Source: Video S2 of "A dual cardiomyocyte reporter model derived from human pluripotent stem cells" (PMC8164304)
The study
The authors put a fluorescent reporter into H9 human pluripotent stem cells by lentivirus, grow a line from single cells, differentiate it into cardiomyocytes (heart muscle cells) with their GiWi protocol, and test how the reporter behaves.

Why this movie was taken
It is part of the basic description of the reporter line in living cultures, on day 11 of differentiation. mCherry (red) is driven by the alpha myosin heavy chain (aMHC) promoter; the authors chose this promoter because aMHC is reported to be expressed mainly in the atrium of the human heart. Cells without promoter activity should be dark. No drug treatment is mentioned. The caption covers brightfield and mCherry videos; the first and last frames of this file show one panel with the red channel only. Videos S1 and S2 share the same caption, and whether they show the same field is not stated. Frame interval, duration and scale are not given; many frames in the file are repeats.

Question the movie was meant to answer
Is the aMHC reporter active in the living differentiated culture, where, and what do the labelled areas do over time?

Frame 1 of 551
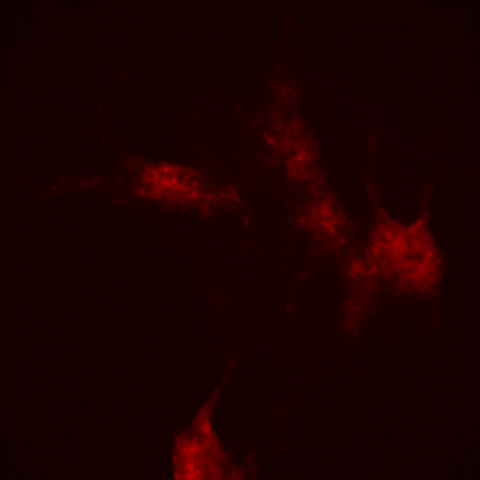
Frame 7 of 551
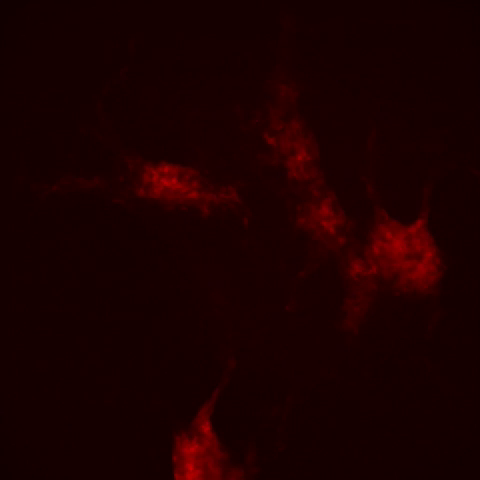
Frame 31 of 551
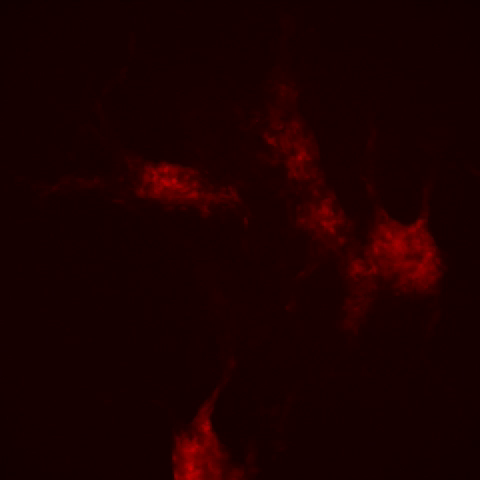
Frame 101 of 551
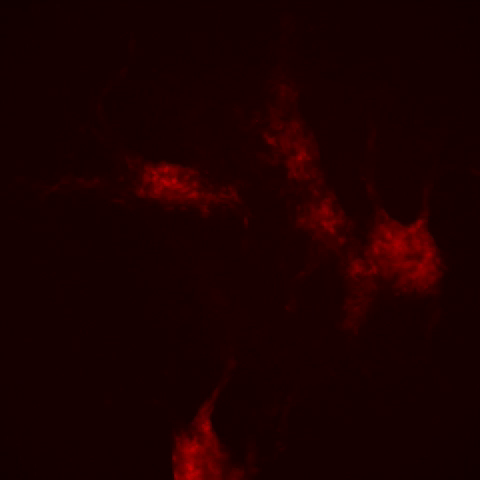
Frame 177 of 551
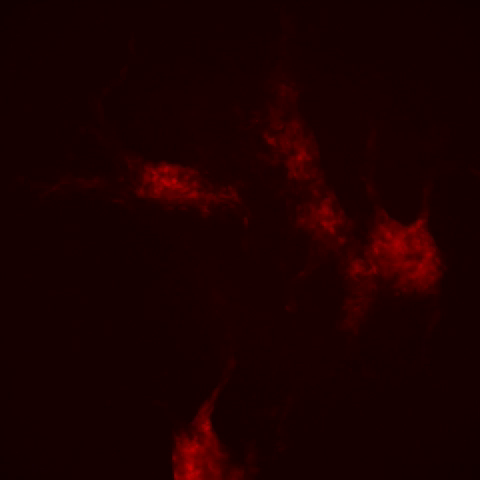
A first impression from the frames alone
One labelled cluster is out of step with the rest, and no simple one-to-one coupling with a short delay fits. The frames and notes show the edge cluster relaxing from an earlier shortening by about frame 61. It then stays at rest to the end, while the other three islands shorten from about frame 232 and recover by about 481. If the edge cluster's beat triggered the aggregate, the delay would exceed 230 file frames. If the later beat were to trigger the edge cluster, the delay would have to exceed about 300. Both are far longer than the roughly 33 frames the beat needs to cross the other islands. Inference: separate pacemakers with functional or anatomical block, intermittent (for example 2:1) conduction, or drive from beyond the field edge. Notes on the companion brightfield movie describe dense tissue between them, so the lack of participation is not explained by an empty gap. Patchy coupling in differentiating cultures is known, so the novelty is moderate.

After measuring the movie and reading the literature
Two heart-cell patches beat at different times
In one dish of human stem-cell-derived heart cells, a patch at the bottom of the view stays still while the patches above it beat, and a second recording of the same field shows the same mismatch with a different time gap.

The question was whether the red-labelled cluster at the lower edge beats out of step with the three islands above it, and whether that means separate pacemakers. The second half cannot be tested here: there is no voltage or calcium signal for this field, no pacing, no clock, and only one event per domain in each file.

The first half holds. In Video S2 the edge cluster is already shortened at frame 1 and half relaxed by about frame 23. While the other islands contract from about frame 233 to 430, 0 of 15 edge tiles move, against 91 of 96 tiles in the islands. The same edge tiles do move in their own event (13 of 15), so their silence is not poor sensitivity.

Video S1 is the same field in brightfield at another time, and repeats the pattern: 0 of 15 edge tiles move in the group beat and 95 of 96 group tiles do. The edge cluster is held contracted to about frame 58, rests by about 91, and stays still while the group beats from 351. Motion vectors agree between recordings (r = 0.83 for the group, 0.72 for the edge). One result is less clean: 22 of 96 group tiles also shift in the first frames of S2, against 0 of 96 in S1. That is probably start-up noise, so I claim group stillness during the edge event only for S1.

A fixed-delay trigger predicts the same lag in both recordings. The lag from edge half-relaxation to group onset is 220 file frames in S2 and 290 in S1, or about 20 and 36 acquired images. Two lags from one field argue against fixed 1:1 coupling, but a change of beat rate could also alter them. The ridge between the domains is dense tissue that is only tugged by about 0.1 px in each event. Separate pacemakers with weak conduction is the best inference; intermittent conduction and drive from outside the field remain open.

The paper uses these videos only to show beating, labelled cells. Fig. 2b shows stills and its enlargement omits the edge cluster; Figures S2 and S4 do not compare islands. The day-29 videos do not test the point.

The kind of behaviour is known. The nearest paper opened reports rat cardiomyocyte clusters forming synchronous subgroups, one largely decoupled; related work covers varying lags, fibroblast links and human iPSC clusters. What is left as new is one unreported human example in one field, seen in two recordings.

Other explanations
1. Intermittent conduction, for example 2:1, from one pacemaker (about 15%). For: cannot be excluded with one event per domain per file. Against: the lag differs between recordings, and no response was seen to 2 of 2 group beats within the file (although only about 130 file frames follow the S2 beat and 100-140 the S1 beat).

2. Edge cluster driven from beyond the lower border (about 12%). For: the cluster is cut by the border. Against: nothing seen; untestable here.

3. One rhythm with a fixed, very long delay (about 3%). Against: edge-to-group delay would exceed 232 file frames in S2 and 350 in S1, while the beat crosses the other islands in about 24-50; the lag also differs. Not excluded if rate changed.

4. Edge cluster activated in the group beat but too weak to see (about 4%). Against: 0/15 tiles move, yet the same tiles move in their own event (13/15). Only calcium or voltage imaging can settle it.

5. Artefact: start-up settling, stage shift, bleaching or codec (about 1%). For: the S2 edge event coincides with file start. Against: in S1 it is a plateau of about 58 frames, in another modality, with matching vectors (r = 0.72) and an all-tile null of 0/15.

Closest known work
Nearest: PMC13405318 (opened). Neonatal rat cardiomyocyte clusters on video are not globally synchronised but form synchronous subgroups, one 'largely decoupled'. Same: label-free motion, groups internally in step and out of step with each other. Differs: rat primary cells, many cycles, 16 samples. Left as new here: one unreported example in a day-11 human culture.

PMC8886216 (opened): video maps of regions poorly correlated with the global beat and a cluster whose lag varies. Differs: isolated animal cardiomyocytes, delays of 100-160 ms.

PMC3123623 (opened): cardiomyocytes joined by fibroblasts synchronise, lose and regain synchrony; delays 0.67-11 ms. Differs: on-chip cells.

PMC4710702 (opened): regional calcium synchrony in human iPSC cardiomyocyte clusters varies and falls on the plate. Differs: calcium within clusters, not two contracting islands.

PMC8178324 (abstract only): synchronisation of beating in formed clusters.

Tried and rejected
- Iterative dense optical flow was unstable on the fluorescence (spikes of tens of pixels); replaced by linear tile registration.
- Start-up artefact as cause of the edge motion: rejected by the S1 plateau and matching vectors. It may explain the 22/96 group tiles moving in S2's first frames, so group stillness in the S2 edge event is not claimed.
- Fixed-delay link: lags differ in file frames, acquired images and contraction durations; rate change not excluded.
- S3 as a repeat: 225 moving tiles mostly start within a few frames of one another, so one unit.
- Seconds: not possible. Contraction takes about 13-15 acquired images in S1 and 16 in S2 but different numbers of file frames, so playback speeds may differ.

